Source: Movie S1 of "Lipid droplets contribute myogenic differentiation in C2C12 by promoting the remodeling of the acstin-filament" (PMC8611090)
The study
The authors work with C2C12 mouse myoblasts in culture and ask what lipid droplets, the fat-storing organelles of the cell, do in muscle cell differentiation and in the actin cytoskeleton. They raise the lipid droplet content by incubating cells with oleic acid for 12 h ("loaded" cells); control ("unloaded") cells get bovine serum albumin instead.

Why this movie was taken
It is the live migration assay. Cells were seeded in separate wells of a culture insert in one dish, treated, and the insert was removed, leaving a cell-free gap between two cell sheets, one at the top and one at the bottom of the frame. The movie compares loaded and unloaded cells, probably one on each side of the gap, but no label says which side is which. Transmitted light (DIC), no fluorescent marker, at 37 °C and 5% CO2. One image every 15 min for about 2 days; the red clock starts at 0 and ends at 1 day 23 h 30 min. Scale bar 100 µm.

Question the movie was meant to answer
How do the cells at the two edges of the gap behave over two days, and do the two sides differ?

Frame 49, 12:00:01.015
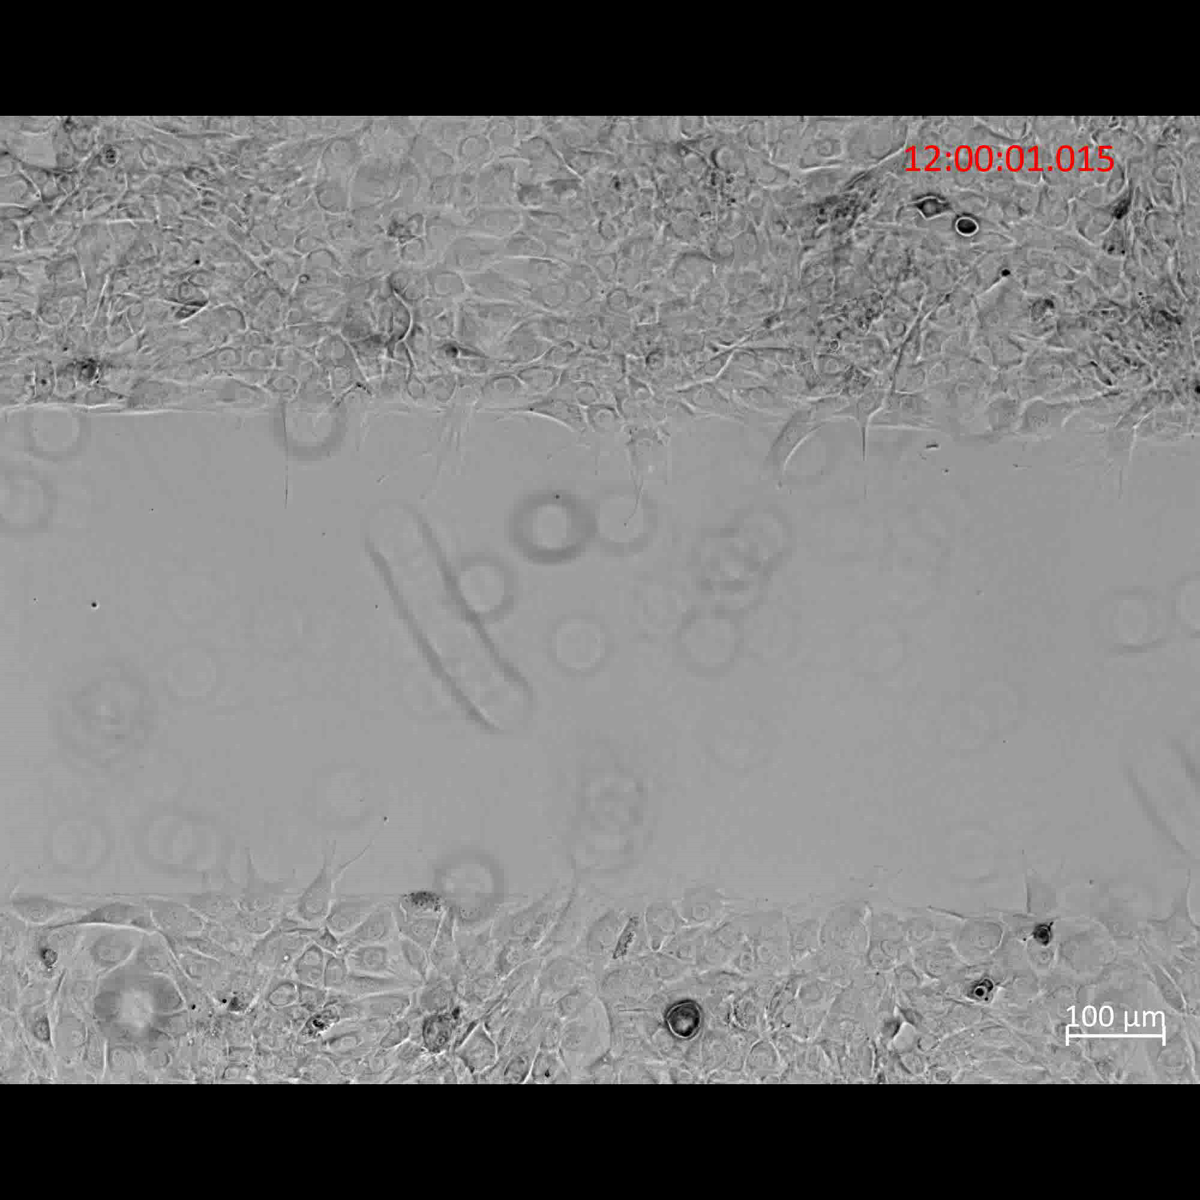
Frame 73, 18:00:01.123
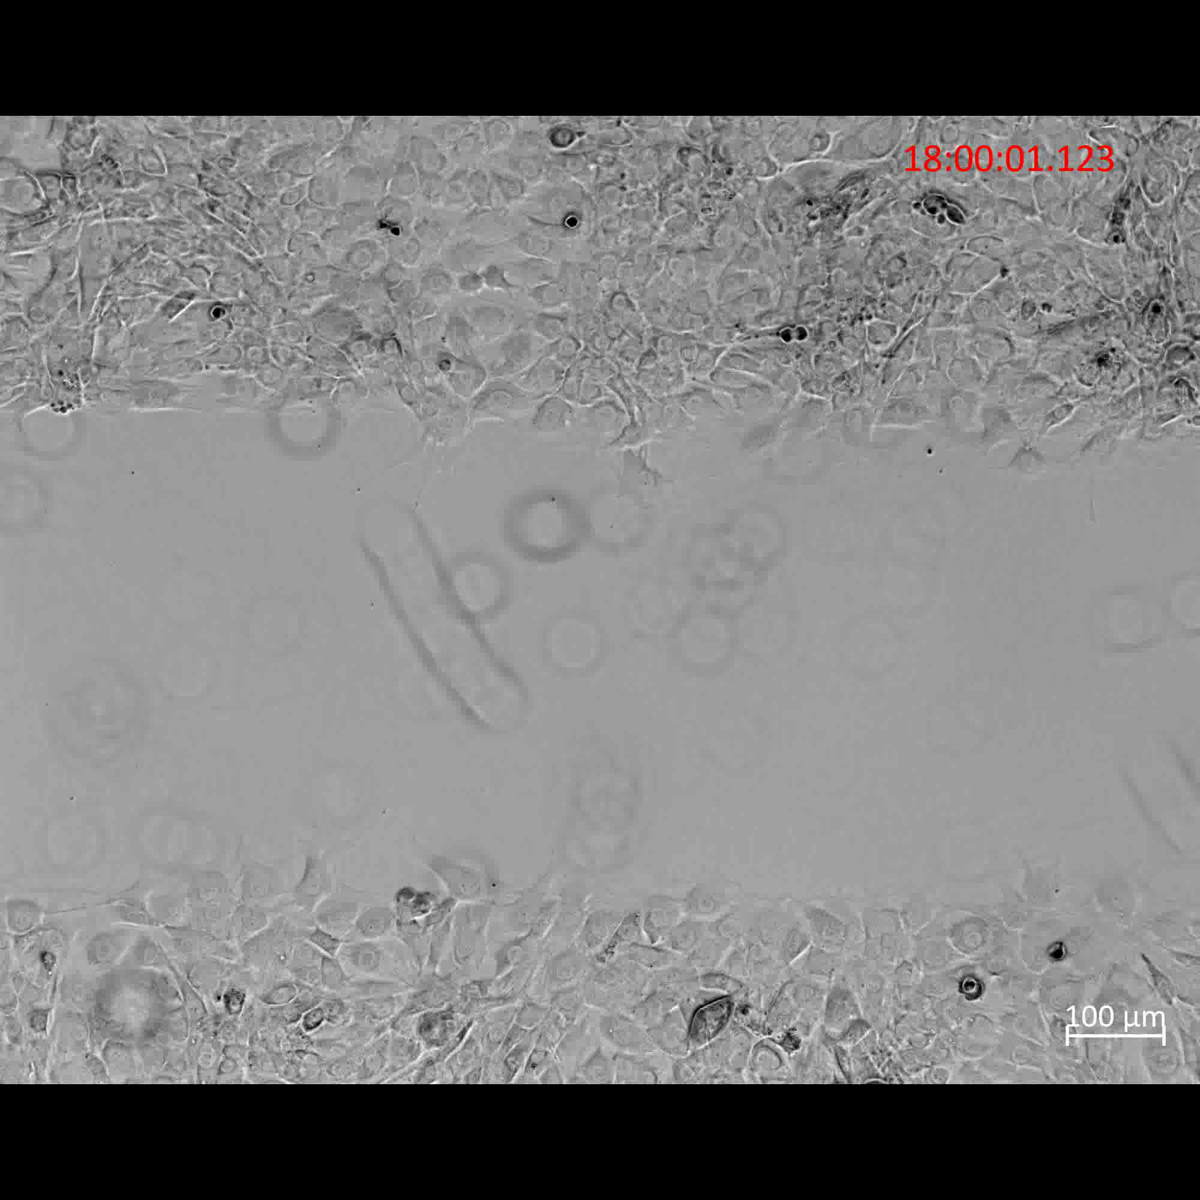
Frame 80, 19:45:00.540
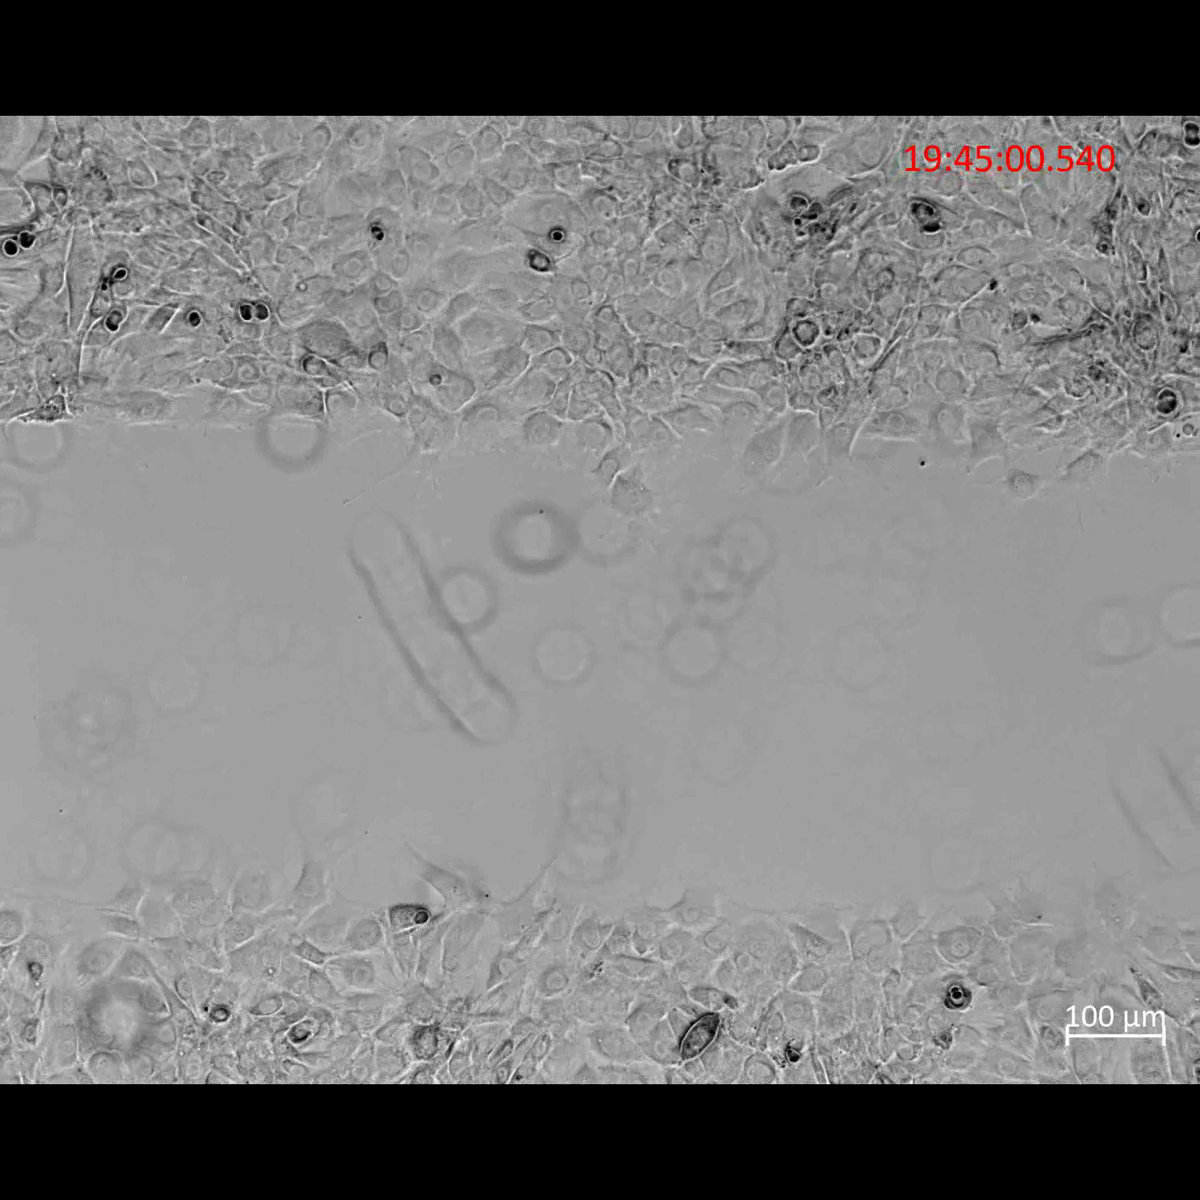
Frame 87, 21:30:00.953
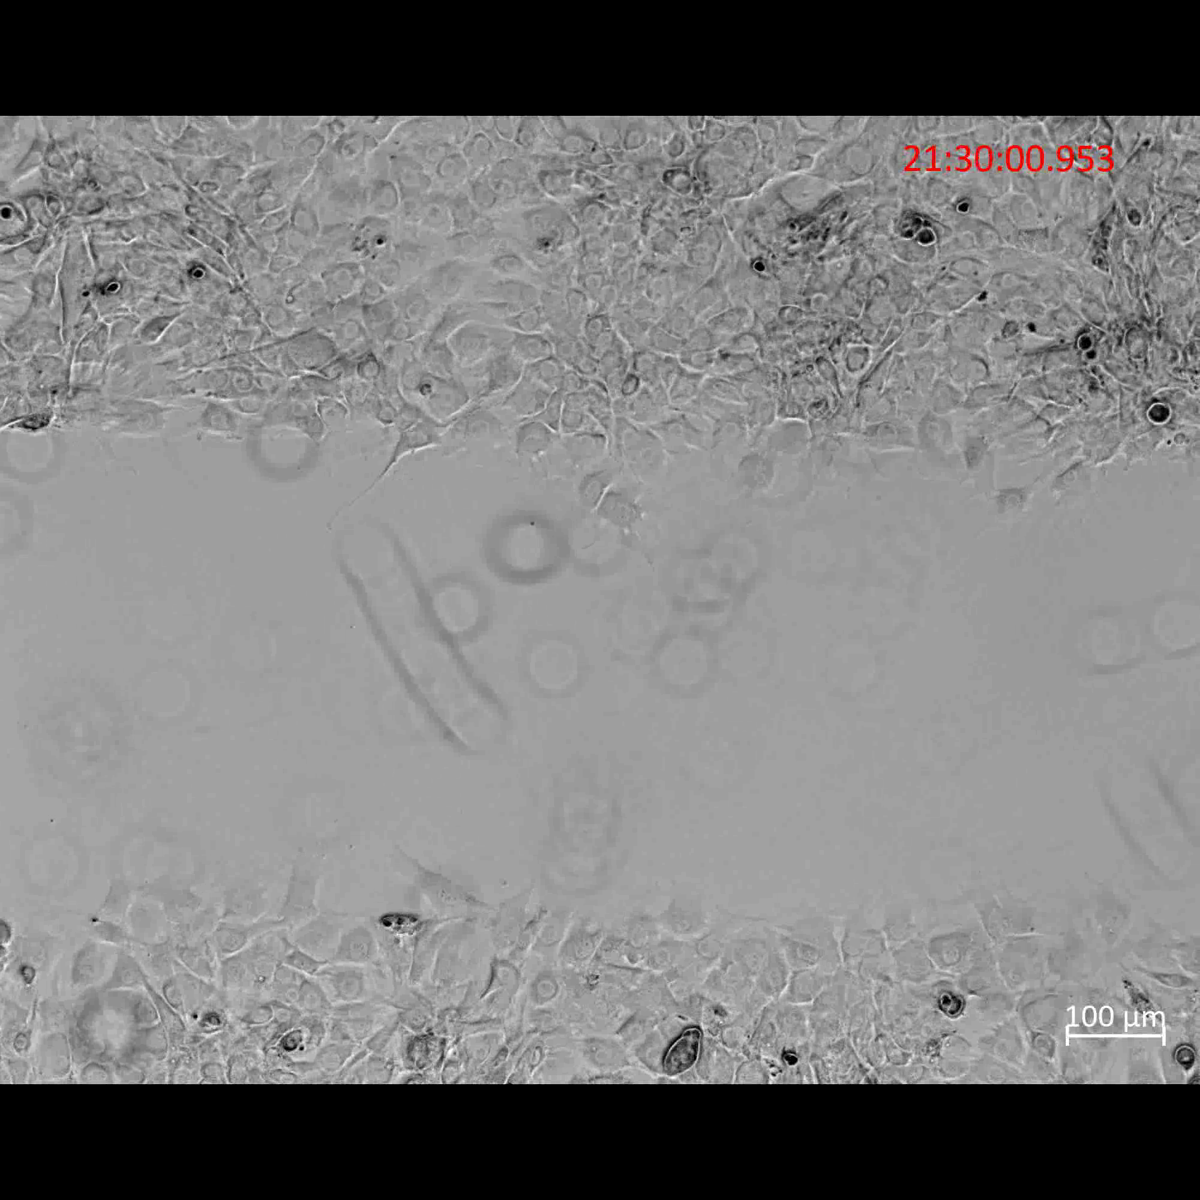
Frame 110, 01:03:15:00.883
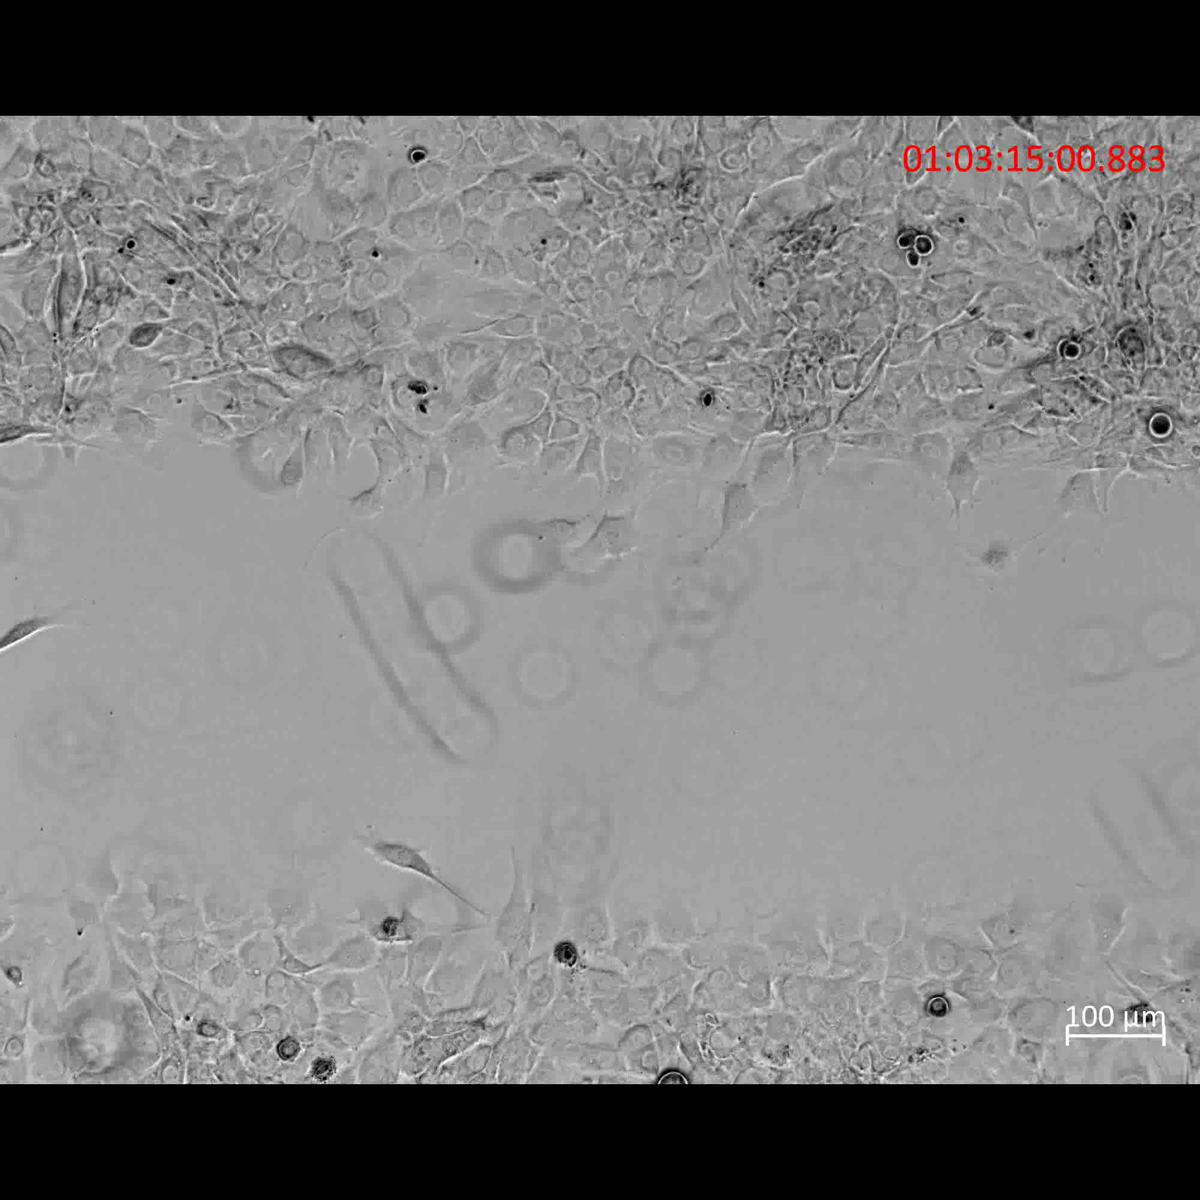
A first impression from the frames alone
Mitosis at the margin repeatedly hands leadership to a daughter that reoccupies its mother's track. Seen: after edge divisions near frames 38, 58, 90 and 118, at least one daughter moves into the gap. In the frame 90 case and the lower-edge frame 118 case, the daughter extends along nearly the same line as its mother's earlier process. Known: retraction fibres can guide spindle orientation and re-spreading in cultured cells. Inference: division could act as a leader-making step, in which adhesion reset frees a cell from its neighbours while residual adhesions store direction. Edge cells that simply happen to divide are the main alternative.

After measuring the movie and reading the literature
Some daughter cells retrace their mother's path
In one gap-closure movie of mouse muscle precursor cells, 6 of 14 divisions at or near the edge sent a daughter into the gap, but only 2 of 5 testable daughters clearly retraced their mother's thin process, and a leading cell on each side never divided before leaving, so division is not shown to make leaders.

What decides between division as a cause of leading and division as a bystander, a division block or adhesion reporters, cannot be done on this movie. What can be tested mostly went against the claim.

Myoblasts at the gap edge divide, and 6 of 14 followed divisions sent a daughter clearly into free space; on the lower margin it was 1 of 6. In two cases the first reader's picture is accurate and striking. At frame 38 the mother rounds up, leaving the tip of her process stuck to the dish, and a daughter extends past it within two hours (123 versus 119 degrees). At frame 90 residues mark the mother's long process and a daughter grows along nearly the same line (129 versus 131 degrees).

That is 2 of 5 testable mothers. The lower daughter at frame 118 is 21 degrees off after its process swung away in mitosis. At frame 127 the leading daughter takes a new direction. At frame 145 the daughter leaves 83 degrees from the mother's process, beside a neighbour. Over the five, agreement is no better than gap-facing headings would give when the better daughter is scored (p 0.24 to 0.75), and borderline at best otherwise (0.03 to 0.28).

Division is not necessary for leading. The first strong upper leader and the most advanced lower cell, followed in every frame while they moved out, never rounded or split; the same darkness measure picks up two known divisions plainly. A broken thread at x=283, with no division seen, was re-occupied along its own line, so such memory does not require mitosis.

One result favours the leader idea: in the upper margin, 3 of 3 dividing front-row mothers gave a leader against about 1 of 15 undivided cells (p=0.005). It was counted by eye, after the fact, in one field, on the lipid-loaded side. Among cells already protruding it shrinks to 2 of 2 against 1 of 6 (p=0.11). Prior protrusion is the likely confounder.

The source paper labels the top loaded and counts gap cells; nothing examined there treats edge divisions or tracks. Daughters respreading along retraction fibres into the mother's footprint is published (PMC7614879), as are leader and follower daughters of protrusive dividing cells (PMC7619237). The sightings are partly right, the leader-making interpretation is not supported, and the solid part is already known. One practical caution remains, as inference: some cells counted as migrated may be daughters of edge divisions.

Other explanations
1. Mitosis makes leaders by freeing a cell from its neighbours (about 13%). For: upper-margin excess, 3/3 vs about 1/15; the U58 daughter detached although her mother had no gap process just before mitosis. Against: a leader on each margin never divided; only 6 of 14 divisions and 1 of 6 lower ones gave a leading daughter; prior protrusion confounds.
2. Heading agreement is chance because processes face the gap (about 10%; a plausible account of the set of five, a poor one for U38 and U90). For: p up to 0.75. Against: two matches within 4 deg at the mother's own residues; one-daughter null with wide headings gives p=0.03.
3. Drift or registration artefact (<2%). Upper residual about 5 px against 76-119 px processes. Lower-strip residual estimate was unreliable (drifted to 40 px), so L118 was judged only in short windows.
4. Rounded cells were dying (<2%). Both daughters respread in the scored cases.

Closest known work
Nearest, opened: PMC7614879 (passages). Retraction fibres give mitotic cells a memory of interphase shape and daughters respread along them into the mother's footprint; Ras and higher motility reduce this. Same: U38 and U90. Differs: MCF10A, no gap, no leader readout.
PMC7619237 (opened, passages): elongated migrating endothelial and neural crest cells keep their shape through mitosis and asymmetric division gives leader and follower daughters. Same: a protrusive cell divides and one daughter leads. Differs: in vivo and micropatterns, fate determinants measured.
PMC6110746 (opened by keyword; no match for division, mitosis, prolif; abstract): followers' forces select leaders.
Abstracts only: PMC8257581 and PMC10431708, cells guided by tracks left on the substrate, no division; PMC9214262, leader/follower and asymmetric division in neural crest.
Left as new: only a small example of the known respreading at a myoblast gap edge.

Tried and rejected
Whole-image phase correlation over-accumulated drift (-98 px against about -66 from the rod). A column-wise front tracker gave no output; a row-wise one replaced it. Blob detection recovered the known divisions but also flagged debris, removed by eye. A both-margin Fisher test (p=0.03) used rough counts and is not relied on. My first check of the undivided leaders sampled only some frames; every frame was then checked and they still did not divide.

